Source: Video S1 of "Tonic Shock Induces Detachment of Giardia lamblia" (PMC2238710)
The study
The authors place Giardia lamblia trophozoites (strain WBC6) in a closed flow chamber at 37C, on glass or on a monolayer of human intestinal epithelial cells (C2BBe-1, a Caco-2 clone), change the solution quickly, and count attached parasites.

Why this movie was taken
It belongs to the experiments with repeated tonicity swings, here 150 mOsm/kg above and below standard growth medium (320 mOsm/kg). Giardia stained with CellTracker Orange (shown in grey) sit on an unstained C2BBe-1 monolayer. Unattached cells were flushed out beforehand. Hypertonic (470 mOsm/kg) and hypotonic (150 mOsm/kg) PEG/electrolyte media alternate, each for 8 min: 3 min of flow at 0.3 mL/min, then 5 min without flow. The blue label names the medium. The caption says the movie opens in leftover growth medium, but the first usable frame is labelled hypotonic, so the exact starting point is unsure. Single panel; playback 50 times real time; no clock or scale bar; frame interval not given.

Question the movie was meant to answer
Does the number of Giardia on the monolayer change as the tonicity of the medium is switched, and if so, when?

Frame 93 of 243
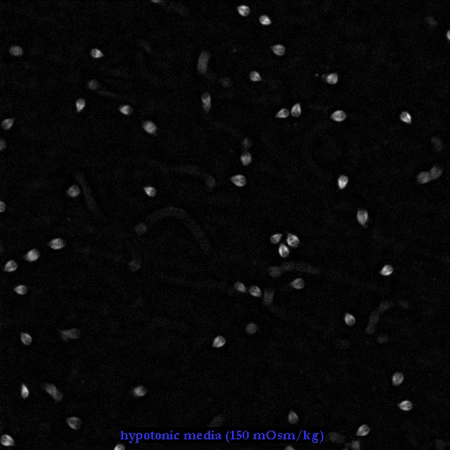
Giardia trophozoites are letting go of a human intestinal epithelial monolayer in large numbers. About 65 held almost motionless through growth medium, through a first 5 min or so of hypertonic medium and through the first nine frames labelled hypotonic. Within the last two frames (roughly 20 s) some 20 have lifted off or moved, and about 45 to 50 crisp, separate teardrops remain, each with a broad anterior and tapered tail. CellTracker Orange fills their cytoplasm; the paler and darker areas inside may reflect nuclei and the ventral disc, but are not resolved enough to say. The epithelial cells beneath are unstained and so invisible.

From other work, a trophozoite swims with eight flagella and grips with its ventral disc, a microtubule-based cup whose rim seals to the surface; how the disc generates grip is debated (PMC3150270, PMC8986099). Luminal tonicity shifts with meals, and water entering a cell in dilute medium should swell it until it sheds solutes.

Holders keep their teardrop shape, and their footprint is unchanged to within a few per cent, so ballooning is not what frees them, although a change in height would be missed. Curved smears running in different directions are probably detached trophozoites swimming during capture; fainter straight, nearly parallel streaks are probably cells carried by the flow. The earlier step into hypertonic medium cost almost none, so a change of solution by itself is a poor explanation.

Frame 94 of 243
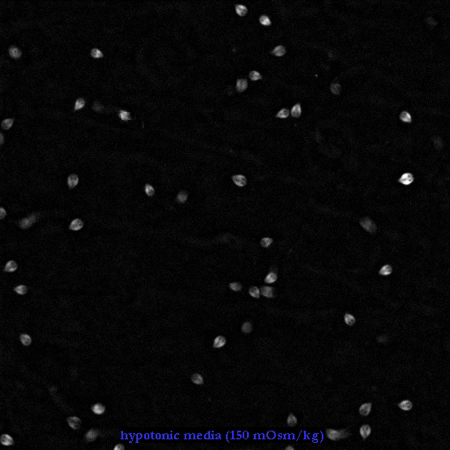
The trophozoites are exchanging places on the epithelium while their number falls. About 30 stay within roughly a body length of where they were, including the close pair, while about a dozen have gone from their spots. Two of the cluster of three have left, and the third has probably shifted by about a body width. Meanwhile, roughly eight sharp cells now sit on sites that were empty, among them one very bright teardrop that may be a former swimmer coming to rest.

Grip therefore seems to be released and regained cell by cell, but release is winning: the low 40s now held compare with about 65 three frames ago, so the fall that began after the hypotonic label appeared is continuing. Sharpness shows only that a cell held still during capture, so some of those that left may have been resting loosely rather than held by the disc. The holders still show no obvious swelling, although adaptation may already have restored their volume. Fewer long curved swimming tracks are visible, perhaps because swimmers have settled, left the focal plane or been carried off; faint straight, nearly parallel streaks suggest the last for some.

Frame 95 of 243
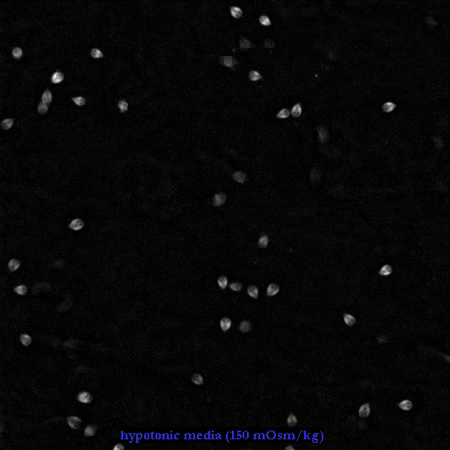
The trophozoites are loosening their hold faster than they regain it. About 15 well-defined cells have left their places and roughly eight have appeared at other sites, leaving about 35, down from the low 40s and from a steady level of about 65 before the losses began. Net detachment in hypotonic medium is therefore clear. It started about nine or ten frames (roughly 1.5 min) after the label changed, whereas the earlier, smaller step into hypertonic medium cost almost no parasites.

About 20 parasites, including the close pair, have barely moved, probably held by the disc. A few others have turned or shifted by less than a body length, as has the one near the upper left whose tail now points elsewhere. These may be skimming or pivoting; in other work trophozoites skim with an incomplete disc rim before it seals (PMC3150270). Another, midway along the monolayer, has dimmed and blurred almost in place, perhaps lifting off or replaced by a swimmer, and a second dim cell has appeared a few body lengths away.

The very bright teardrop noted earlier has already gone, so it was paused rather than settled. No holder looks swollen, so bursting does not explain the losses.

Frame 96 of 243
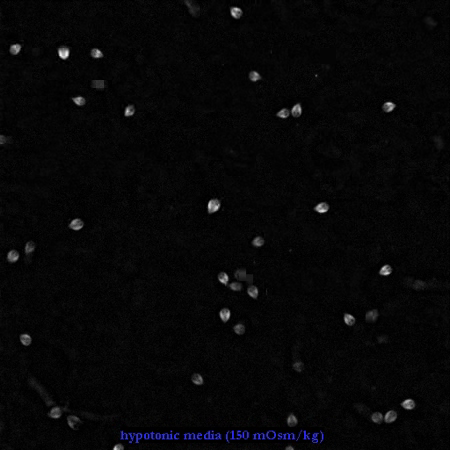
The trophozoites keep trading places, but losses and gains are now nearly balanced: about eleven have left their sites and roughly eight have appeared elsewhere, so the count stays in the mid-30s. The steep fall has slackened, at about half the number that held before the losses began.

The parasites seem to differ in grip. About 18, including the close pair, keep both position and orientation, as expected if their discs are sealed to the epithelium. Around eight others have moved less than a body length or turned, probably skimming before sealing or after loosening.

Of the two dim cells midway along the monolayer, the one that had blurred in place has gone. The other is matched by a sharp, bright teardrop about two-thirds of a body length away, probably a swimmer or loosened parasite that has regripped. Near the lower left, a fresh cell sits at the end of a faint streak, probably a swimmer that paused during capture. Holders still show no obvious swelling.

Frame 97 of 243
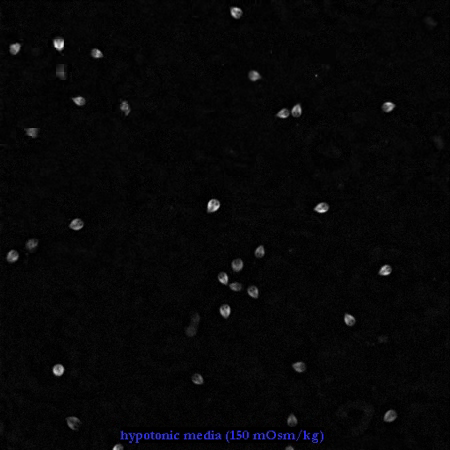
Trophozoites are again letting go more often than they resettle. Six well-defined cells have left, three of them from the lower right, while only about two have appeared at clearly new sites, so roughly 31 remain. The parasite number has thus about halved within six frames, after holding steady until well into the hypotonic label.

About 20 parasites, including the close pair, hold position and heading, as sealed discs would allow. Several others shift or turn by a body length or less, and the blurred cell in the central group is now sharp nearby, probably regaining hold. The lower-left arrival has gone, so it was only pausing.

Near the lower-right departures, a faint loop suggests a trophozoite circling during capture, possibly one that just detached; Giardia is known to circle near surfaces.

A newly arrived parasite at lower left looks round. It is no wider than its neighbours, so tilt or an end-on view explains it at least as well as osmotic swelling.

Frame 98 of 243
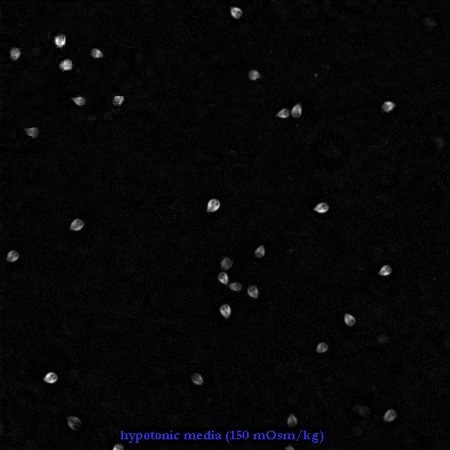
The parasites' exchange has slowed sharply. Only two well-defined trophozoites have left their sites, one at the left and one at the lower right, and one has appeared a couple of body lengths from the latter, perhaps the same cell after a short move. About 30 remain, so net loss has nearly paused. Departures have dwindled from about fifteen per step to two, as expected if weakly held cells left first and those with sealed discs remain, though adaptation to the hypotonic medium could also contribute.

Some 23 to 25 parasites, including the close pair, keep position and heading. Several upper-left cells shift by a body length or less, probably skimming, while the uppermost cell of the central group has moved sideways and dimmed, perhaps loosening or tilting.

The round parasite at lower left is probably the teardrop now beside its old site, which favours tilt over swelling. The circling swimmer at lower right is now only a faint blur, so its fate is unclear.

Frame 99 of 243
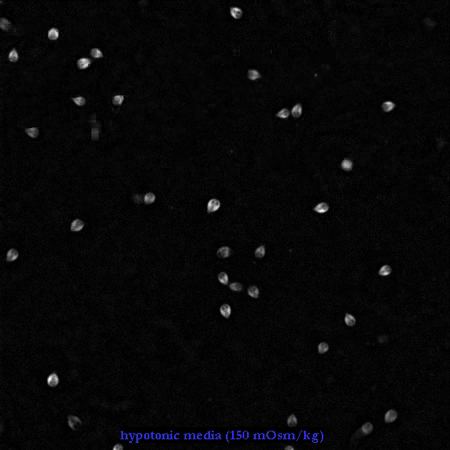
Arrivals now slightly outnumber losses: one well-defined trophozoite, at lower centre, has left its site while three have appeared, so about 32 remain. Net detachment has stopped, at least for now, in medium still labelled hypotonic. That fits a depleted pool of weak holders, with adaptation also possible; a gain of two could equally be ordinary swimmer traffic.

The newcomers are probably still settling. Two look round, no wider than their teardrop neighbours, so they are more likely tilted than swollen; one has a faint partner image, suggesting it moved during capture. The third has a faint trail and lies near the lower-right blur, so it may be that swimmer regaining contact.

About 24 parasites, including the close pair, stay put. In the upper-left group, two have glided by up to about a body length and another has pivoted, as has one at lower left. The central group's uppermost cell has shifted and turned but remains distinct, so it is probably skimming rather than lifting off.

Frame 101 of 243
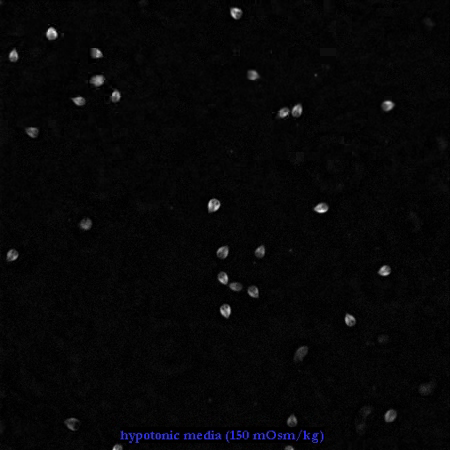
The loosely held trophozoites are letting go again. All three recent arrivals have vanished, so they were paused rather than settling as I suggested. A bright teardrop at lower left also went early in the interval, and another toward the lower right left later, with a dim, elongated cell beside its old site that may be the same parasite lifting off. With no sharply settled replacements, about 28 remain. The earlier gain was therefore swimmer traffic, and adaptation need not explain it.

About 22 parasites still hold position and heading, consistent with sealed discs. The central group's uppermost cell has turned and sharpened, probably regaining contact, while one upper-left parasite has glided more than a body length. At left, a dim, round cell lies just beside where a teardrop stood: probably that parasite loosening and tilting, since it is no wider, though a replacement is possible. One member of the close pair has pivoted slightly. The label still reads hypotonic, so tonicity remains an unproven cause.

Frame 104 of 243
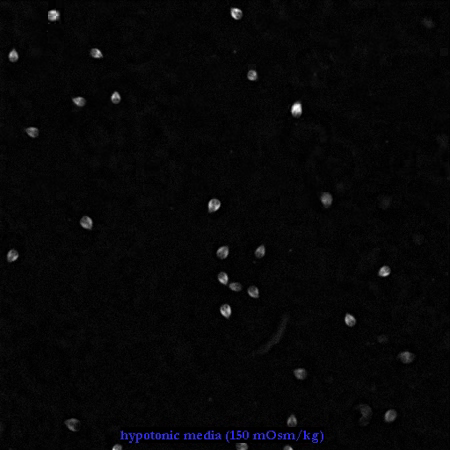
Trophozoites are still losing and regaining their grip, but the count stays near 28 because gains almost match losses. Even long-standing holders now let go: one of the close pair leaves its place early, an upper-left parasite blurs, shifts and disappears, and a teardrop at the right goes last. The remaining pair member has brightened, so its partner may lie over it, though faint blurs nearby could equally be that partner swimming off. Prolonged holding therefore does not guarantee a permanently sealed disc.

Recovery is also visible. The round cell at left quickly became a crisp teardrop, supporting tilt rather than swelling, and the dim elongated cell I took to be lifting off sharpened, then glided and turned, so it probably regained contact. A teardrop right of centre has become dim and rounded beside its old site, probably loosening. Two newcomers near the lower edge and lower right may only be pausing. About 20 parasites hold firm in medium still labelled hypotonic.

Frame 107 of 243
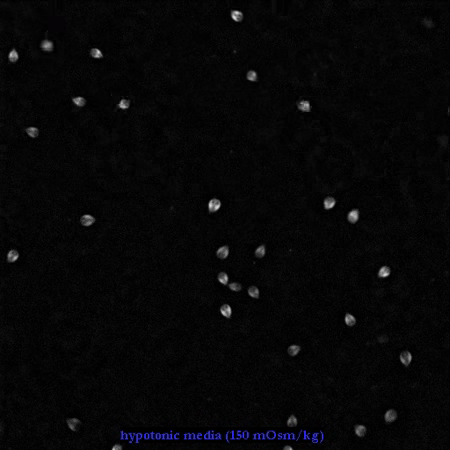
The trophozoites are now mostly relocating and regaining hold, so about 30 remain despite the hypotonic medium. At lower right, a faint swimmer circles through most of the interval, then gives way to a sharp cell on its path, probably the same parasite coming to rest. Another arrives late, right of centre, while the lower-edge newcomer leaves early, and a third cell appears at lower centre only briefly.

The uppermost-left parasite slips about two body lengths, leaving a brief faint trail, and another near lower centre glides a similar distance the opposite way. These opposed moves suggest self-propulsion by flagella rather than flow.

The dim, rounded parasite right of centre, which I thought was loosening, quickly became a crisp teardrop and was probably resettling. The surviving pair member dims abruptly and then shifts, as expected if an overlying partner left, though tilt could also explain it. The central group holds, and no parasite visibly swells.

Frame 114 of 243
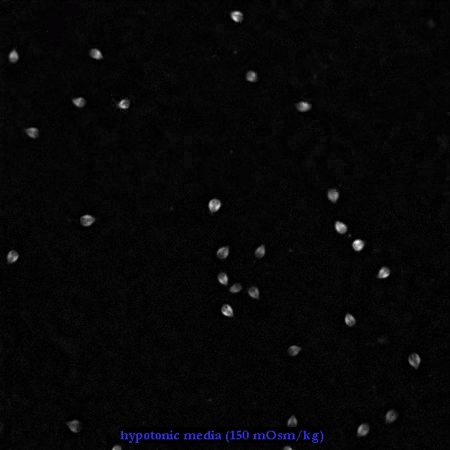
The trophozoites are settling into a quieter state: after brief early exchanges, no well-defined cell arrives or leaves, and about 30 remain in medium still labelled hypotonic. The uppermost-left parasite, which had slipped earlier, soon vanishes; a sharp cell briefly at the nearby upper edge may be the same one swimming away. Right of centre, one teardrop turns and leaves its place, then two cells appear close by and stay. One is probably the displaced parasite and the other, bright and rounded, a swimmer regaining contact.

The parasite at lower right that had settled only a few frames earlier rounds and dims for one frame, then becomes a teardrop again about three-quarters of a body length away and stays there. That quick recovery fits a loosened, tilted disc resealing better than osmotic swelling. A neighbour nearer the bottom glides about a body length away and returns. Later movement is mainly one parasite right of centre slipping slightly. Most others, including the central group, hold firm, so low tonicity alone is not driving continuous detachment, and adaptation remains possible.

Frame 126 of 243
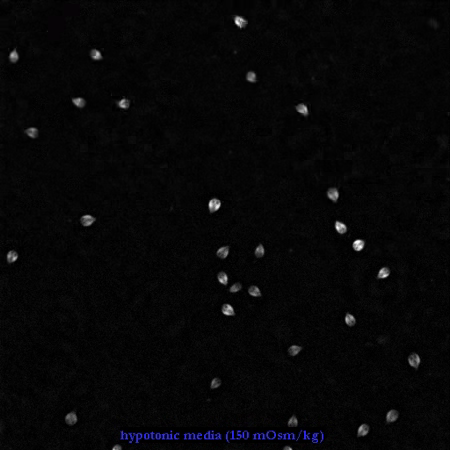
The trophozoites have reached an almost steady hold on the epithelium: none leaves, one joins, and about 31 remain in medium still labelled hypotonic. The newcomer, below the central group, arrives early and then keeps its place and heading. It is therefore probably a swimmer whose disc has gripped, unlike earlier arrivals that paused and left.

The remaining movement is mostly pivoting. One upper-right parasite turns its tail early, and the lower-left one then swings around and shifts about half a body length. The uppermost also shifts slightly, while two in the central group rotate slowly without leaving. Their different headings argue against simple alignment by flow and suggest that attached cells can adjust position without letting go, perhaps by flagellar beating.

With few swimmers visible, exchange has nearly stopped. This strengthens the view that low tonicity is not continuously driving detachment, but cannot separate adaptation from early loss of weak holders. No holder visibly swells.

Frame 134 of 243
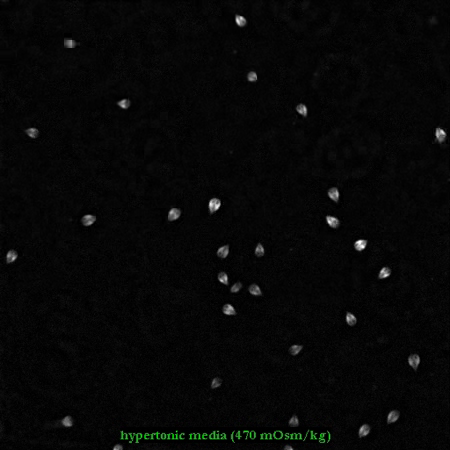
The trophozoites become mobile again shortly after the medium turns hypertonic, though the count stays near 31. Their grip is steady up to the switch and for the next three frames, roughly 30 s. Then a bright cell appears at the right edge, and almost together three upper-left holders leave their places. One sharp cell now sits between those vacated sites, possibly one of the three after a short move, and another has appeared beside the bright teardrop above the central group. Both are too new to call settled.

Right of centre, a long-steady parasite turns and glides about half a body length, while the lower-left one shifts and gains a faint streak, probably skimming or loosening. The central group holds firm.

Hypertonic medium should draw water out of the cells, yet no shrinkage is obvious. Flow restarts with each switch, so shear or disturbed swimmers could contribute. Yet the first step into hypertonic medium, from growth medium and about half as large, dislodged almost no parasites, so flow alone is a less likely cause than the large osmotic change. The earlier calm may still partly reflect stopped flow.

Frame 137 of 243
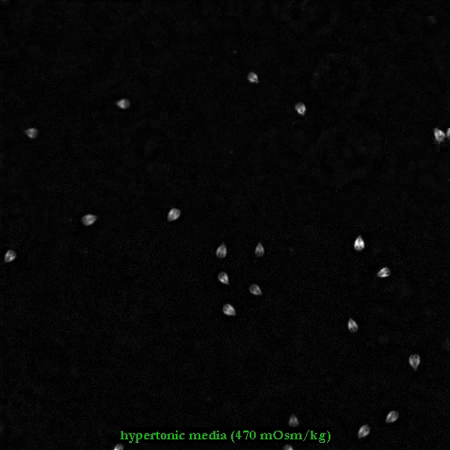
The trophozoites are now detaching in a real net loss, from about 31 to 23, soon after the switch to hypertonic medium. Nine leave in succession: first four, including a central-group member and the streaked lower-left parasite, then three more, and finally the topmost cell and the bright teardrop above the central group. Only one appears, at the right edge. One parasite right of centre smears before vanishing, probably caught lifting off.

Because some of these cells had held through the quiet hypotonic phase, their discs probably lost grip through a new disturbance rather than slow exhaustion of weak holders. Departures are scattered, and few swimmers or resettlers replace them, as expected if restarted flow carries loosened cells away. The osmotic change could be weakening the discs; shear could help pull them off, though it removed almost none at the first, smaller hypertonic step.

About 20 hold their places, although one at the right pivots sharply and another below it slips about half a body length. Most holders' footprints are only a few per cent smaller than before the switch, so any shrinkage is slight.

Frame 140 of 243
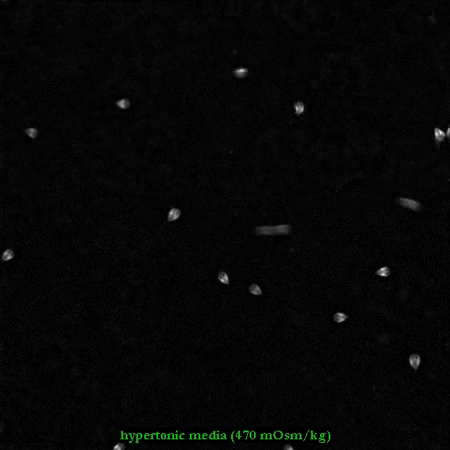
Detachment continues at nearly the same pace, and the attached population has halved since the switch to hypertonic medium, from about 31 to 15. Eight trophozoites leave and none is clearly replaced. The central group, which held firm through the hypotonic phase, falls from five to two, so even long-standing disc attachments are now failing.

The parasites probably release in stages. The bright teardrop right of centre first shortens and turns, then disappears, while the left-hand holder shifts slightly before going. The bottom-right cell also turned before leaving. Loosening need not end in loss, since the parasite below the bright one pivots sharply and then holds. The uppermost remaining cell has shifted nearly a body length and stays smeared, so its grip may be weak.

Detached cells now leave straight, nearly parallel streaks, unlike the earlier curved, varied tracks, so flow is probably sweeping them away. That explains poor resettling, but not whether osmotic water loss or shear breaks the grip. The holders do not visibly shrink.

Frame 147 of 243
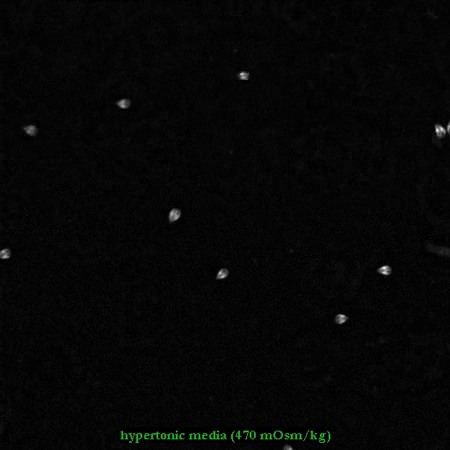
Detachment continues but slows: four trophozoites leave, taking the count from 15 to 11, about one-third of the 31 present at the hypertonic switch. The slowdown is not just a smaller pool, because a smaller fraction now leaves over a longer interval, perhaps because stronger discs remain or cells are adapting. A straight, smeared streak late in the interval suggests that flow is still running.

The losses are bunched. After an initial lull, one of the last two central-group members, the lower-right teardrop and a lower-edge cell disappear close together; then the parasite right of the uppermost cell shifts, twists and vanishes. The surviving central-group member pivots by roughly a right angle but stays, probably loosening without full release. The smeared uppermost cell sharpens, so it has probably steadied its hold.

A bright teardrop appears for one frame about two body lengths beyond the earlier right-hand streak and along its line. It is probably that detached parasite touching down or pausing on its way, so a swept cell can still make brief contact. No large shrinkage is evident; osmotic stress and shear remain unseparated.

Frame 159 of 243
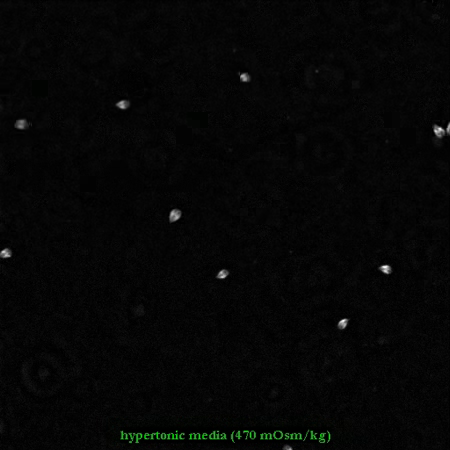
Detachment has stopped: all 11 trophozoites keep their hold, and none joins for good, leaving about one-third of those present at the hypertonic switch. The survivors therefore withstand medium still labelled hypertonic, either because their discs were stronger from the start or because they have adapted.

At least five dim, out-of-focus bodies, probably detached parasites above the monolayer, drift leftward on nearly parallel, straight paths. They slow from about five or six body lengths per frame to about two within some seven frames. Such shared motion suggests passive transport in a current that is dying away, about 3 min after the switch, when the flow should end. The last holder left just before the current visibly faded, so falling shear may help to keep the survivors in place but is not clearly what ended the losses. One body near the upper left looks sharp for one frame and a bright cell visits the upper right corner, but neither stays.

Attachment still permits adjustment. The left-hand parasite slides gradually by most of a body length without letting go; its direction matches the drift, so drag may have helped. The one at lower right instead pivots steadily and shifts slightly against that drift, probably through its own flagella, while the uppermost turns and rounds, perhaps by tilting. The remaining holders barely move and show no obvious shrinkage.

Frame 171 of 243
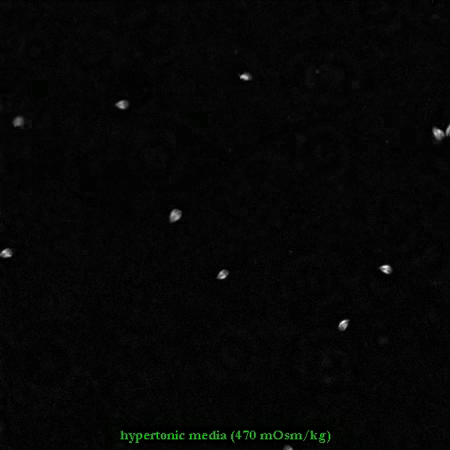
The remaining trophozoites are keeping their hold: all 11 persist and none joins, so the plateau reached after the hypertonic losses is lasting. Detachment was therefore a burst after the switch rather than a steady drain, which fits stronger discs, adaptation or reduced shear.

One dim body, probably a detached parasite, drifts on to the left at a fairly constant one and a half to two body lengths per frame and leaves the field about halfway through the interval; another, fainter one drifts the same way and is lost from view. A slow residual current therefore persists above the monolayer without dislodging any holder, and few visible candidates for reattachment remain.

Two holders may be less firmly seated. The upper-left parasite slips a fraction of a body length late in the interval; its image is too coarse to tell whether it also tilts. The uppermost turns from round to narrow and bright. Because its neighbours keep their size, that probably reflects tilting rather than osmotic shrinkage. One of the right-edge pair pivots slightly, while the others barely move.

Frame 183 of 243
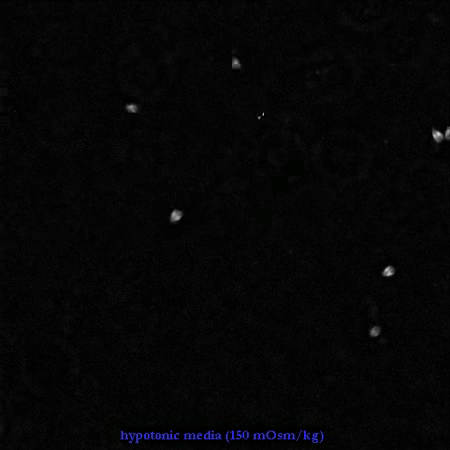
Detachment resumes around the return to hypotonic medium: five of the 11 trophozoites lose their places, and one newcomer leaves the count at seven. The upper-left parasite, which had been drifting, and the left-edge cell go together in the last view still labelled hypertonic. In that same view other holders dim and shift slightly, so the new medium or its flow had probably already arrived. The lower-right parasite had turned in that view; it then slides a little and disappears, followed by the one below the centre and the lower-edge cell.

The survivors of hypertonic medium were therefore not permanently resistant. Each full swing seen so far, down, up and now down again, has been followed by a burst, which suggests that a large change itself, rather than one particular tonicity, disturbs disc grip. Faint straight streaks suggest that flow has restarted and may carry loosened cells away, but the first, smaller hypertonic step cost almost none, so flow alone is unlikely to explain all the bursts.

The dim, round newcomer at lower right, with a faint trail, follows a curved swimming track in the previous frame close by; it may be the parasite lost nearby or a passing swimmer. The uppermost cell dims and drifts about a body length, as does its left neighbour by slightly less, so both may be weakly held. No uniform swelling is evident.

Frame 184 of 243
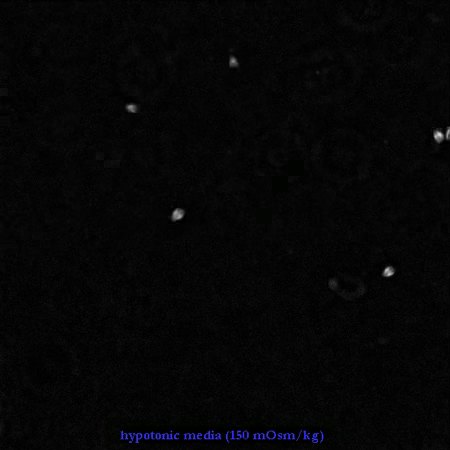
The round newcomer has let go, so it had only paused on the epithelium. The six parasites still in place are all survivors of the hypertonic phase. Nothing replaces the newcomer, so the net loss seen since the return to hypotonic medium has gone one cell further.

A faint, nearly closed loop with a brighter end now lies about four body lengths from the vacated site. It is probably one trophozoite circling during capture, perhaps the one that just left, although a passing swimmer is possible. Such a tight turn needs flagellar propulsion, so at least one free parasite remains motile after repeated tonicity swings. It also suggests that any current at the swimmer's height was too weak to stretch its path into a straight streak, which makes strong shear a less convincing cause of this particular departure.

The six holders shift only slightly. The uppermost drifts a little farther and may still be weakly held. None visibly swells.

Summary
Giardia trophozoites hold the epithelium with a ventral disc (known from other work, PMC3150270) and can release, swim, skim and regrip. Frames 1 to 30 are a title. A full 8 min medium lasts 47 or 48 frames, so a frame is about 10 s.

In growth medium (31 to 50) and a first hypertonic step (51 to 81), about 65 parasites stayed almost motionless and their number barely changed. The hypotonic label appears at 82. Nothing much happened until 91; then, from frame 92, attachment collapsed to about 45–50 (93), 31 (97) and 28 (101), amid vigorous exchange with curving swimmers. Losses and gains then balanced, leaving about 31 (126 to 133). After the hypertonic label at 130, losses began at 134 and took the count to 23 (137), 15 (140) and 11 (147), including all but one of the long-steady central group. The 11 held to 175. Two left at 176, one frame before the hypotonic label, and six were left by 184. By 186 only two of those six holders remained. A circling swimmer then came to rest (187) and a second arrived by 195; both stayed until the next change, at 224, after which three cells were left by 237.

Loss therefore came in bursts followed by plateaus. Adaptation, stronger discs among survivors, or flow stopping could explain the plateaus; drifting cells slow down around 148 to 155, about when flow should stop.

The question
Yes, the number changes: it falls within about 2 min of each full swing between 470 and 150 mOsm/kg, in either direction, and then levels off. Losses begin about 100 s after the hypotonic label (82 to 92), about 40 s after the hypertonic label (130 to 134), and at or just before the second hypotonic label (177). The last change (224) costs only a few cells. Neither tonicity alone seems responsible.

The first step, from growth medium to hypertonic, cost almost none. It is half as large and, if flow ran then as the protocol says, it shows that shear alone does not dislodge these parasites. It does not exclude shear helping to remove discs already weakened, and the movie has no same-tonicity switch as a control. The single field, small late numbers and detachment inferred from disappearance also limit the conclusion.

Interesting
1. Holders slide or pivot without leaving (frames 126, 147 and 159), while some turn before vanishing (140). Disc grip may have a reversible, partly sealed state; in other work attachment and detachment are stepwise, with skimming cells showing an incomplete disc seal (PMC3150270). I am fairly sure of the movement, less of its meaning. Imaging a labelled disc by TIRF on glass, with flagellar beating blocked, would test it.

2. The size or history of the osmotic step may matter more than its direction: +150 mOsm/kg cost almost none, whereas the swings of 320 mOsm/kg in both directions did. Parasites that held through the hypertonic plateau still let go afterwards (176 to 186), so resistance is temporary. Confidence is moderate for the first point, low for the second, with only 11 cells. Graded steps with identical flow, against same-tonicity switches, would separate these.

3. Holders' footprints changed by no more than about 7% at the switches examined, although brightness shifted with the medium, and a swimmer circled tightly and later came to rest (182 to 187). In the authors' second movie, on glass, cells also detach under hypotonic shock while flagella keep beating. Volume regulation may be fast or act mainly on height, and loss of grip need not mean loss of motility. Three-dimensional volume imaging with flagellar and viability markers would test both.

